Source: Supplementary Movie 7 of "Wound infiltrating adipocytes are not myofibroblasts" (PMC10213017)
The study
The authors use genetic lineage tracing and live imaging in mouse skin explants and wounds to compare how adipocytes and fibroblasts respond to skin injury. Explants are 2 mm punches of newborn mouse back skin, cultured fascia side up; the culture serves as an injury and scarring model.

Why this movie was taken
To follow single adipocyte-lineage cells during the second day of culture (stated as 24 h to 48 h); companion movies cover fibroblasts and a later day. The explant is AdipoqCre;R26LSL-H2B-mCherry, so nuclei of adiponectin-lineage cells carry mCherry (red). Live 3D multiphoton imaging, one panel. Nuclei were detected and tracked automatically in Imaris; the pale spheres appear to be the detected spots, and the lines are tracks coloured by time (blue early, red late), shown as trailing tails. About 15 min per frame; the printed clock runs from 0:00:00 to 17:30:18. Scale bar 80 µm. No structures are labelled.

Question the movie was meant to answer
Do adipocyte-lineage cells change position in the explant during this period, and if so how far, in which directions, and how does each cell's movement relate to that of its neighbours?

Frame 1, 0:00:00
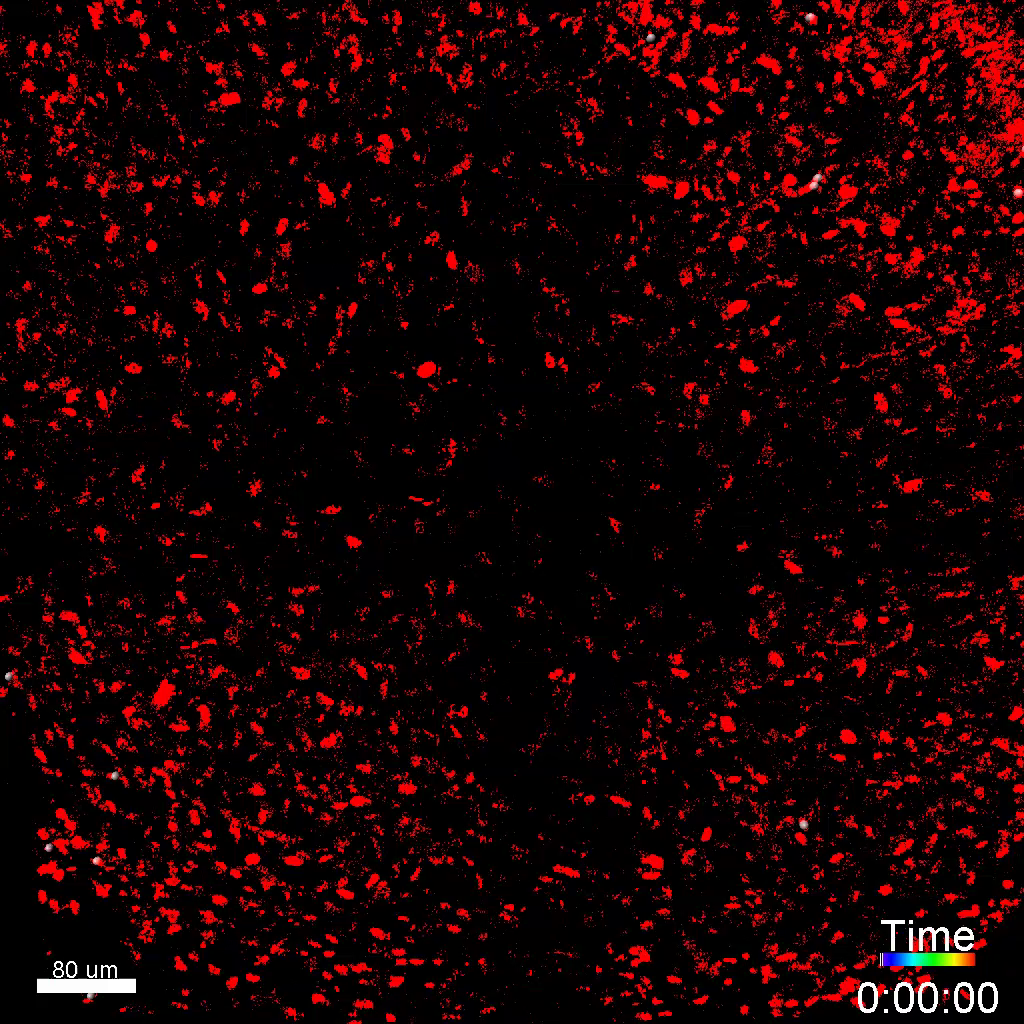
The fat layer of newborn mouse skin is being followed in an explant cultured fascia side up, beginning its second day after the punch. In intact skin, dermal adipocytes lie beneath the fibroblast-rich dermis, storing lipid and signalling to neighbouring follicles, fibroblasts and immune cells. A mature adipocyte is normally held in place by its large droplet, its basement membrane and surrounding matrix, with the nucleus pressed to the rim. Adiponectin-Cre permanently switches on H2B-mCherry in this lineage, so a cell stays marked even if it later loses lipid or adipocyte identity. The label shows nuclei only; it cannot report lipid content, cell shape or protrusions.

The experiment asks whether injury mobilises these cells. Independent crawling should give neighbours differing paths, whereas collective migration or passive carriage by contracting matrix should give aligned ones; nuclear tracks alone may not separate the last two.

At this start, many compact round to oval nuclei, roughly 10 µm long, are scattered through the tissue, crowded toward the periphery and sparse centrally. That gap may reflect fewer lineage cells or tissue lying at another depth. Fine specks are probably noise or dim nuclei. Only a few nuclei carry tracking spots, and no trails exist yet, so movement cannot be judged.

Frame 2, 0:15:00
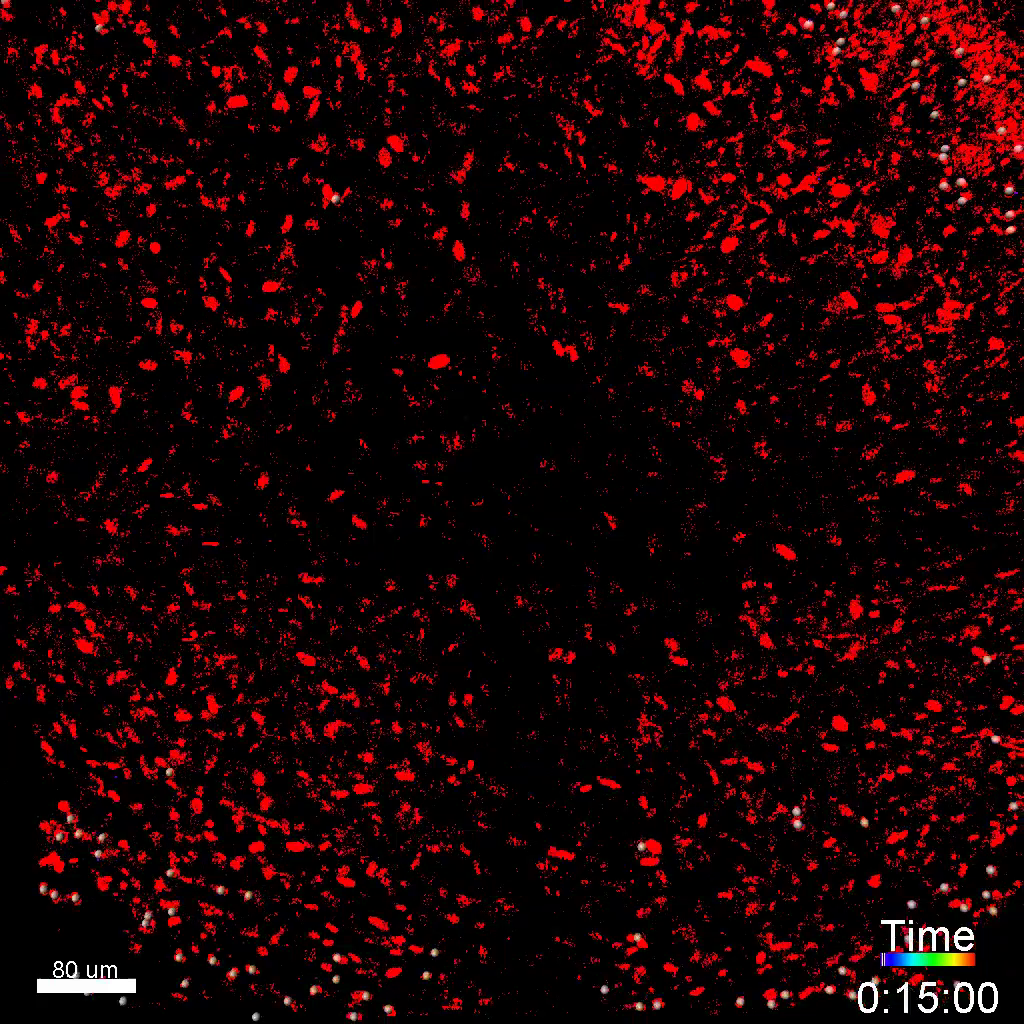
Adipocyte-lineage nuclei are already shifting together, in a pattern best explained by the tissue drawing inward. Nuclei in the lower half move upward by roughly 7-14 µm, those on the left move rightward and many on the right move leftward by about 6-7 µm; near the top, nuclei move mostly sideways toward the middle, with little vertical shift. A uniform sample drift could add to the upward component, but it would not make opposite sides converge.

Close neighbours largely keep their spacing and orientation as they travel, including the paired nuclei in the lower half. This favours shared displacement over independent crawling. At about 0.6 µm/min, and nearly 1 µm/min in places at lower right, passive carriage seems likelier than every adipocyte migrating at once. Contractile fibroblasts pulling on connected matrix are a plausible, unseen source: in explants of this kind, fascia fibroblasts are known to move to the centre and contract the skin from all sides [PMC7648088]. A single interval could also capture settling or doming of the explant, so persistence must be tested.

The additional spots at the periphery reflect nuclear detection, not newly arrived cells.

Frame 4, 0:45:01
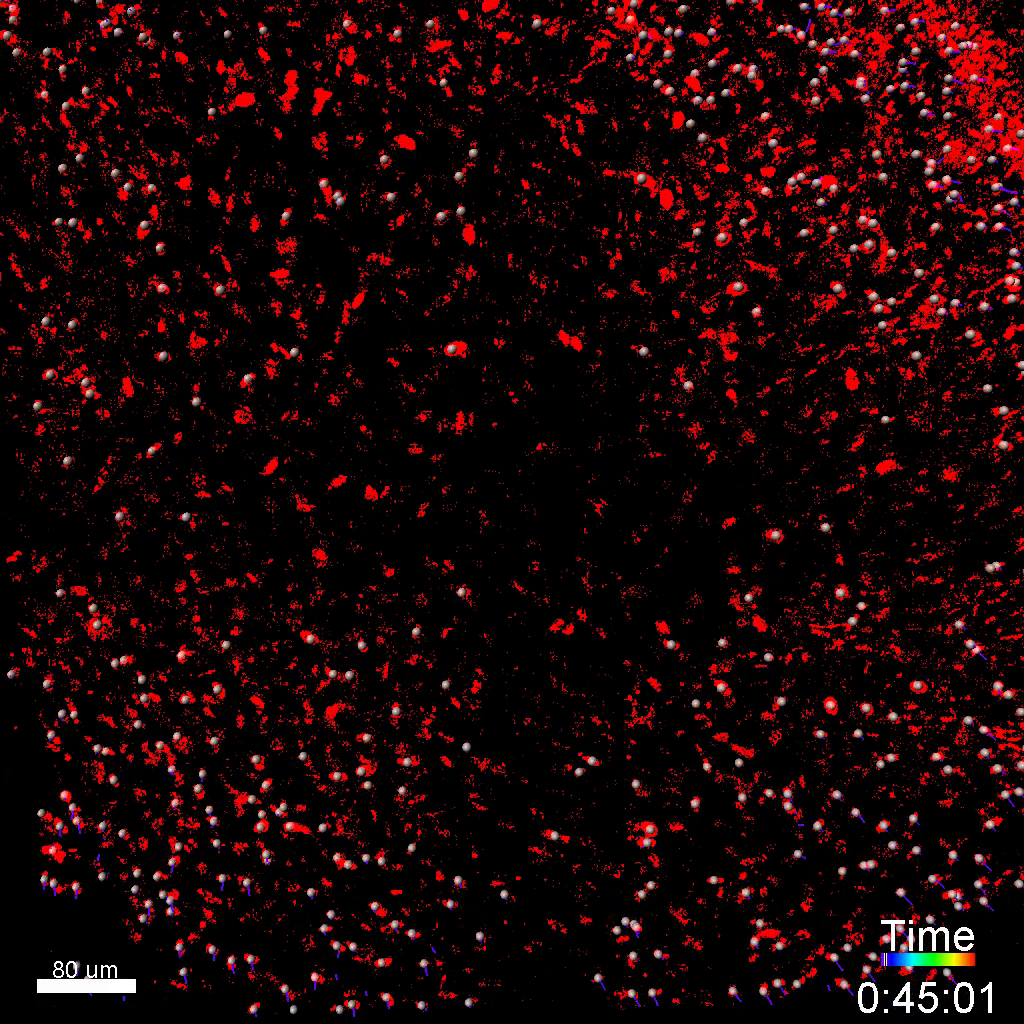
The adipocyte lineage is still being drawn inward over this half hour, so the earlier convergence was not a single settling jolt. Trails now record it: nuclei along the lower edge have moved upward, those at lower right up and to the left, and those at upper right mainly leftward. Nuclei in the lower half shift about 14-15 µm in all, or roughly 0.5 µm/min, and most of the tissue slows in the second half, from about 0.6 to 0.4 µm/min in the lower half.

Neighbours mostly travel in parallel with smoothly changing direction across the explant, as expected if connected matrix is contracting, probably under fibroblast traction. The coupling is not perfectly rigid: in an upper-right pair both nuclei move about 12 µm, but one goes almost straight left while its partner also drops by nearly 10 µm, so they begin to separate. That could reflect local shear, different depths or some independent motion.

Many more spots reflect tracking coverage, and the thinner nuclear signal could be bleaching or a depth change, so neither shows proliferation or death.

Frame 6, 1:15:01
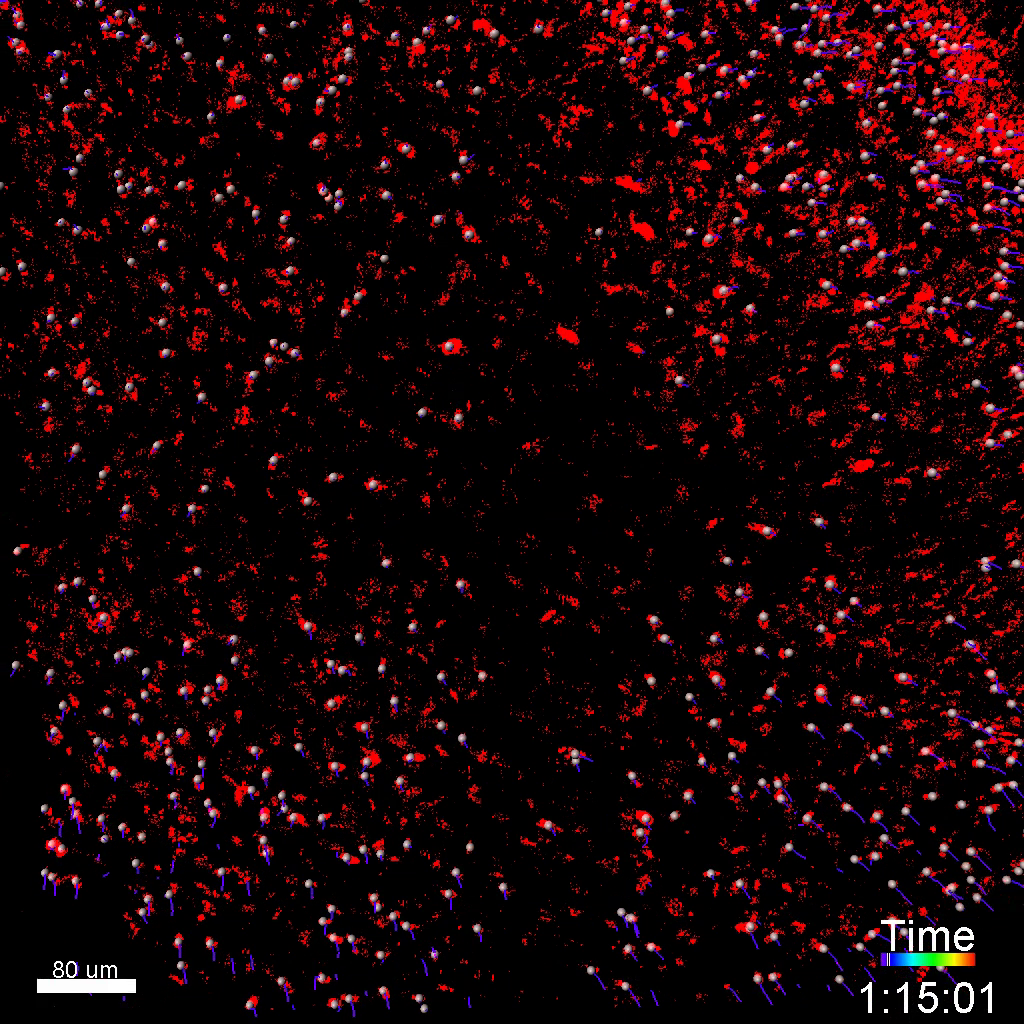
The adipocyte lineage keeps being carried inward but more slowly, at about 0.2-0.3 µm/min, with the strongest displacement toward the right and lower edges. Right-hand nuclei move about 6-12 µm in this half hour, leftward in the upper part and up and leftward below, while lower-left nuclei rise about 5-9 µm. Nuclei at upper left and near the centre shift only a few micrometres, so the left side now contributes little rightward motion.

Nearly parallel trails that lengthen gradually with distance from this quiet region suggest strain in connected tissue, probably contracting matrix. The gradient rules out uniform drift as the whole explanation, although drift could add to the leftward bias; coordinated migration remains possible.

One nucleus breaks step: the lower member of the earlier upper-right pair moves down and left in two similar steps, totalling about 30 µm, while its partner shifts about 12 µm. This persistence makes real local slippage or independent migration more plausible, though a different tissue depth could also explain it.

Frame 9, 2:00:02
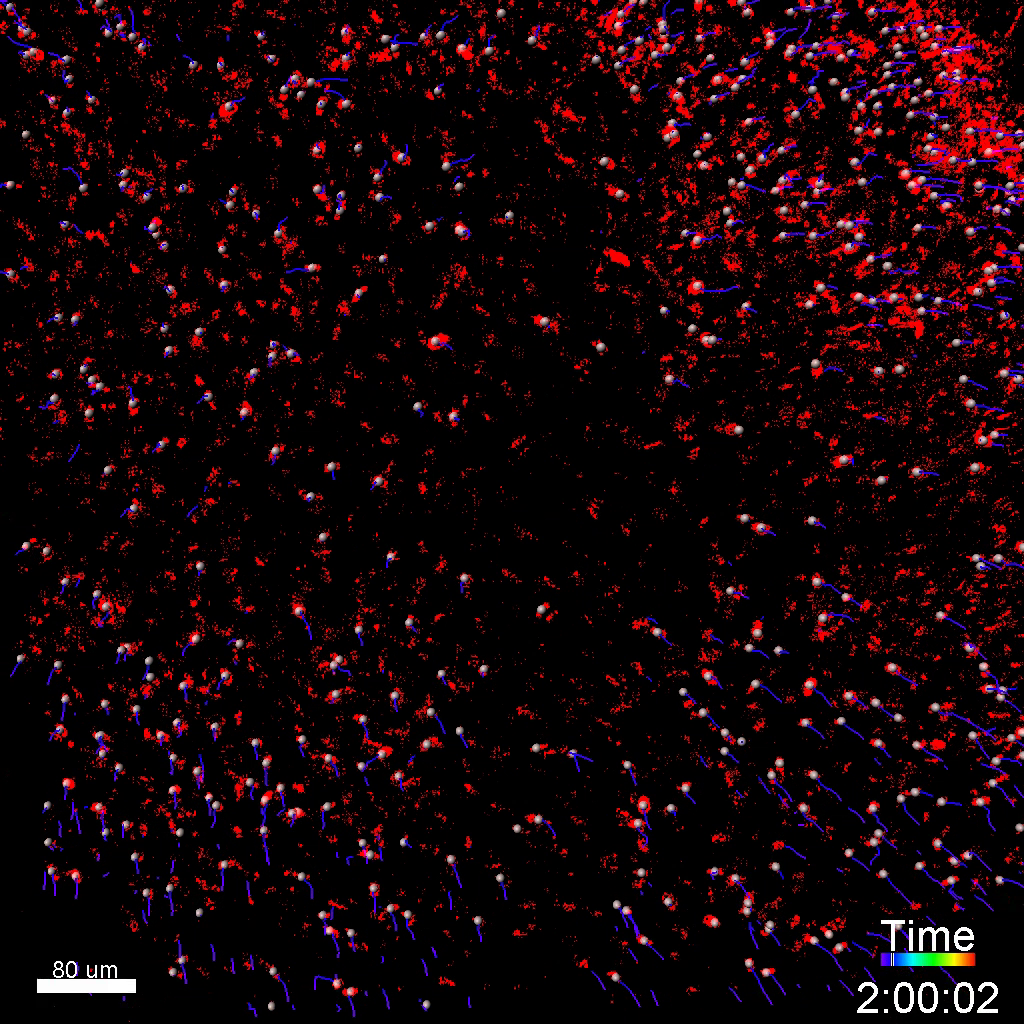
The adipocyte lineage is still being carried inward, but more slowly. Right-hand nuclei move mostly leftward, or up and left lower down, by about 5-13 µm in 45 minutes, against 6-12 µm in the previous half hour. Nuclei near the lower-left margin rise about 6 µm. Connected matrix probably nears a balance between contraction and elastic resistance, although weakening traction would look similar.

Because the slowing is shared, it fits common mechanical driving better than unrelated crawling, but coordinated migration is not excluded. Neighbours do not travel equally: on the upper right one nucleus covers about 20 µm while nearby ones cover 4-10 µm along similar directions, suggesting local strain, different depths or individual movement. The out-of-step nucleus moves another 30 µm down and left, strengthening the case for real local slippage or migration.

Some upper-left trails now point in conflicting directions; because spots there are dim and crowded, linking errors could explain them.

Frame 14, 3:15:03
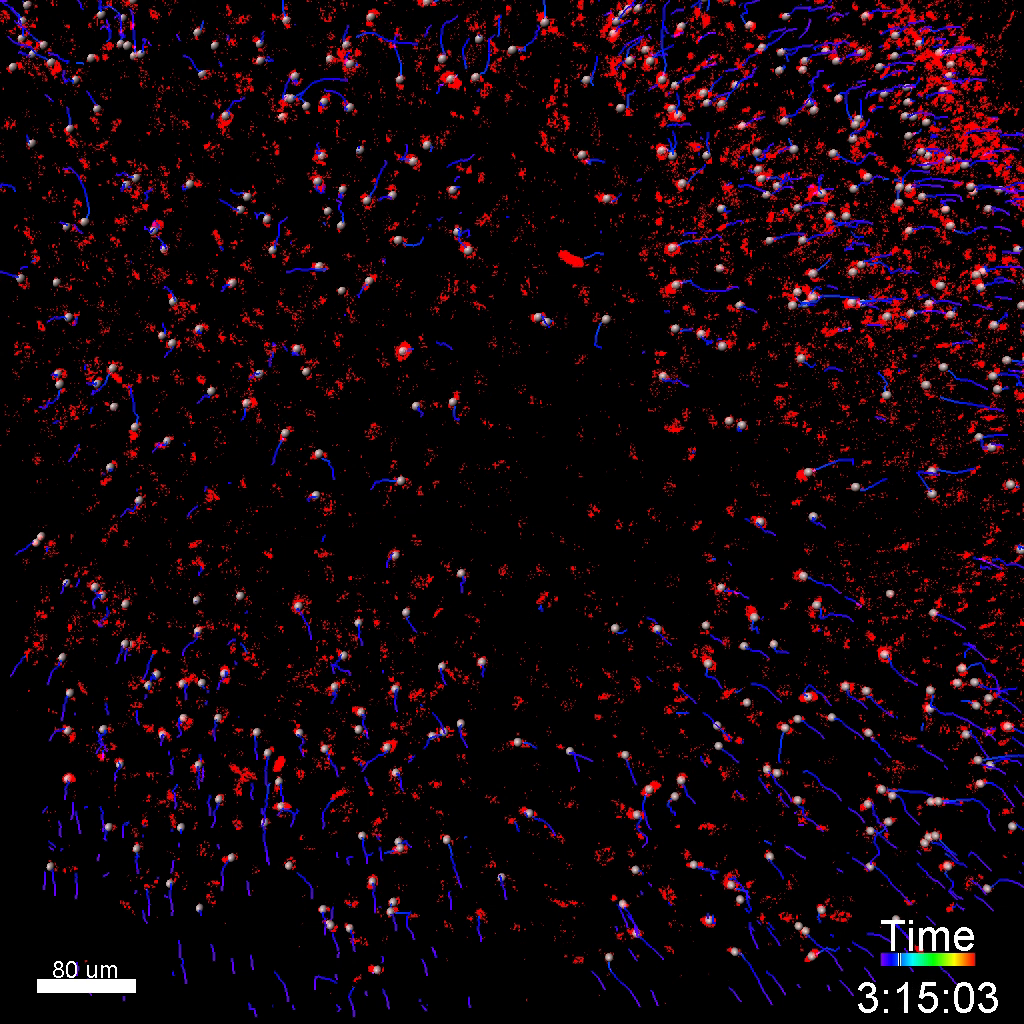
Movement of the adipocyte lineage is becoming less uniform: the shared inward carriage is fading, while a minority of cells, mostly in the upper and right-hand tissue and around the sparse centre, travel well beyond their neighbours. Over 75 minutes lower-left nuclei rise only about 5 µm, and lower-right ones move up and left by about 6-13 µm in most cases, near 0.15 µm/min. This supports contracting matrix approaching mechanical balance.

Against that background, one round upper-central nucleus moves about 27 µm left, quickly then slowly, while close neighbours shift 1-11 µm. A right-of-centre nucleus moves a similar distance left and down, speeding up midway, although those just below it shift about 5 µm. An elongated nucleus, probably the earlier out-of-step one, goes about 35 µm left, and another climbs about 20 µm upward.

The differing timing and distance make some independent migration more likely. Yet nearly nine in ten of the faster cells still end up closer to the sparse centre, so inward-directed migration or faster carriage at some depths fits better than random wandering. Phagocytes carrying labelled nuclei also remain possible. Abandoned trails at the lower margin mark lost detections, not demonstrated death.

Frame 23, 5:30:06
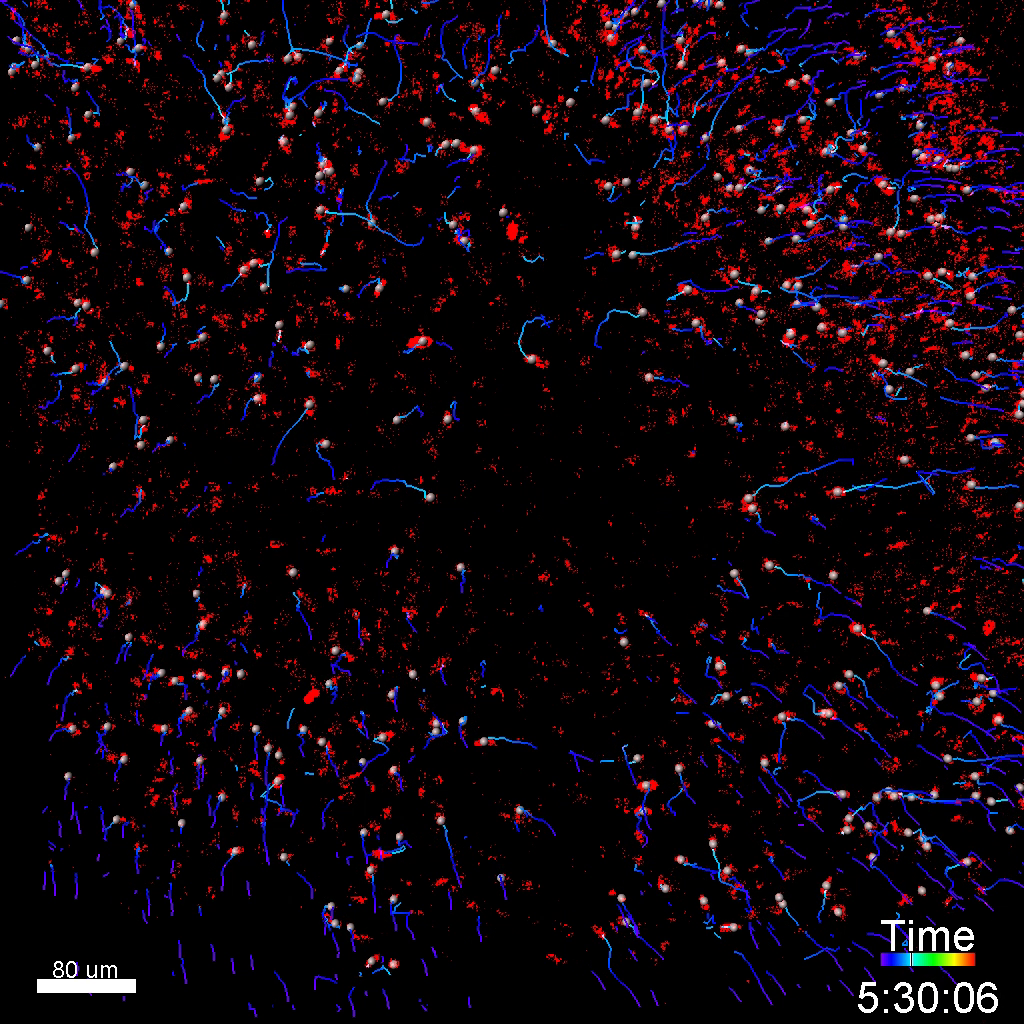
The explant has moved from shared carriage toward individual movement with a common bias: most lower-left nuclei now shift only a few micrometres in 135 minutes, while scattered adipocyte-lineage cells travel tens of micrometres, most of them inward. In the last two hours about nine in ten of the cells covering more than 15 µm end nearer the sparse centre, whereas slower cells average only about 3 µm that way. At the right border of the sparse centre, one nucleus advances steadily leftward by about 35 µm; its close neighbour climbs and then loses its tracking spot. Other paths depart from the trend: one turns from climbing to moving right about 30 µm, and one upper-central nucleus hooks from leftward to downward.

Simple contraction of connected matrix cannot easily produce such turns, or so wide a gap between fast and slow neighbours, so active migration with an inward preference is now the better explanation for these cells. Their roughly 0.2-0.4 µm/min is plausible for mesenchymal crawling; they may have shed enough lipid to move, but nuclei cannot show this. The right-of-centre nucleus goes another 50 µm, slowing before turning down beside a nearly stationary neighbour. Local shear or phagocyte transport remains possible, and linking in the crowded upper right is unreliable.

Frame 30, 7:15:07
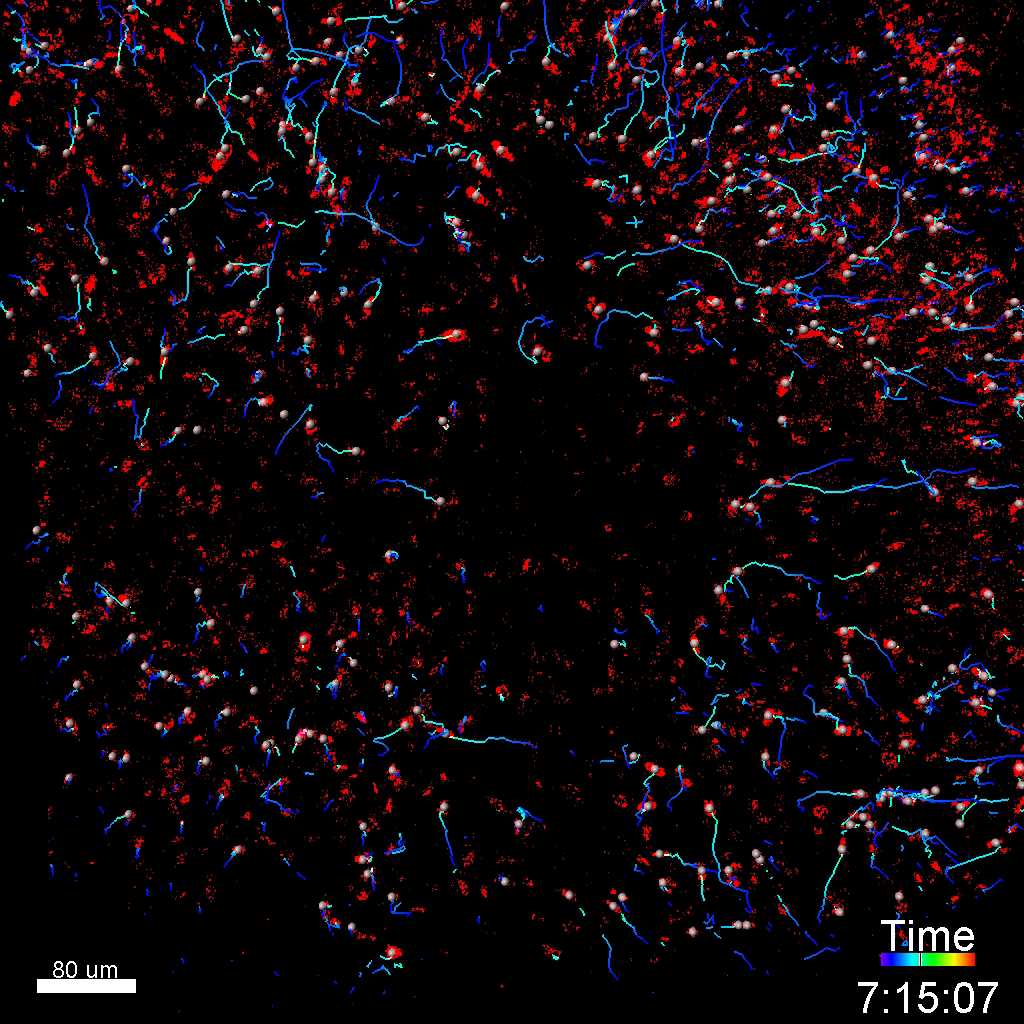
Shared carriage has nearly stopped, and a migratory subset of the adipocyte lineage now dominates the movement: most lower-left nuclei stay within a few micrometres over 105 minutes, while scattered cells travel 25-60 µm. The movers are not randomly aimed. About four in five of the faster ones end nearer the sparse centre, mostly heading down from the upper left and left from the right, while slower nuclei average little more than 1 µm inward. A guidance cue, aligned matrix or more room inward could bias them. One nucleus right of the sparse centre covers about 55 µm leftward in uneven bursts, closing on a pair that has almost halted.

Exceptions are clear. Below it, a recently detected nucleus moves right about 30 µm. An elongated nucleus at the upper border of the sparse centre, probably the early out-of-step one and mostly untracked here, glides up and left by about 30 µm in 45 minutes, faster than most tracked cells. In the lower half, one nucleus runs about 60 µm left and up while another approaches it from the left.

Stop-and-go motion at about 0.3-0.6 µm/min suits mesenchymal crawling, with pauses perhaps reflecting adhesion or obstructing matrix. Nuclei cannot exclude other modes: fly fat body cells reach wounds by adhesion-independent peristalsis [PMC6113741]. Carriage inside phagocytes remains untested. The vanished early trails have simply aged out of the display.

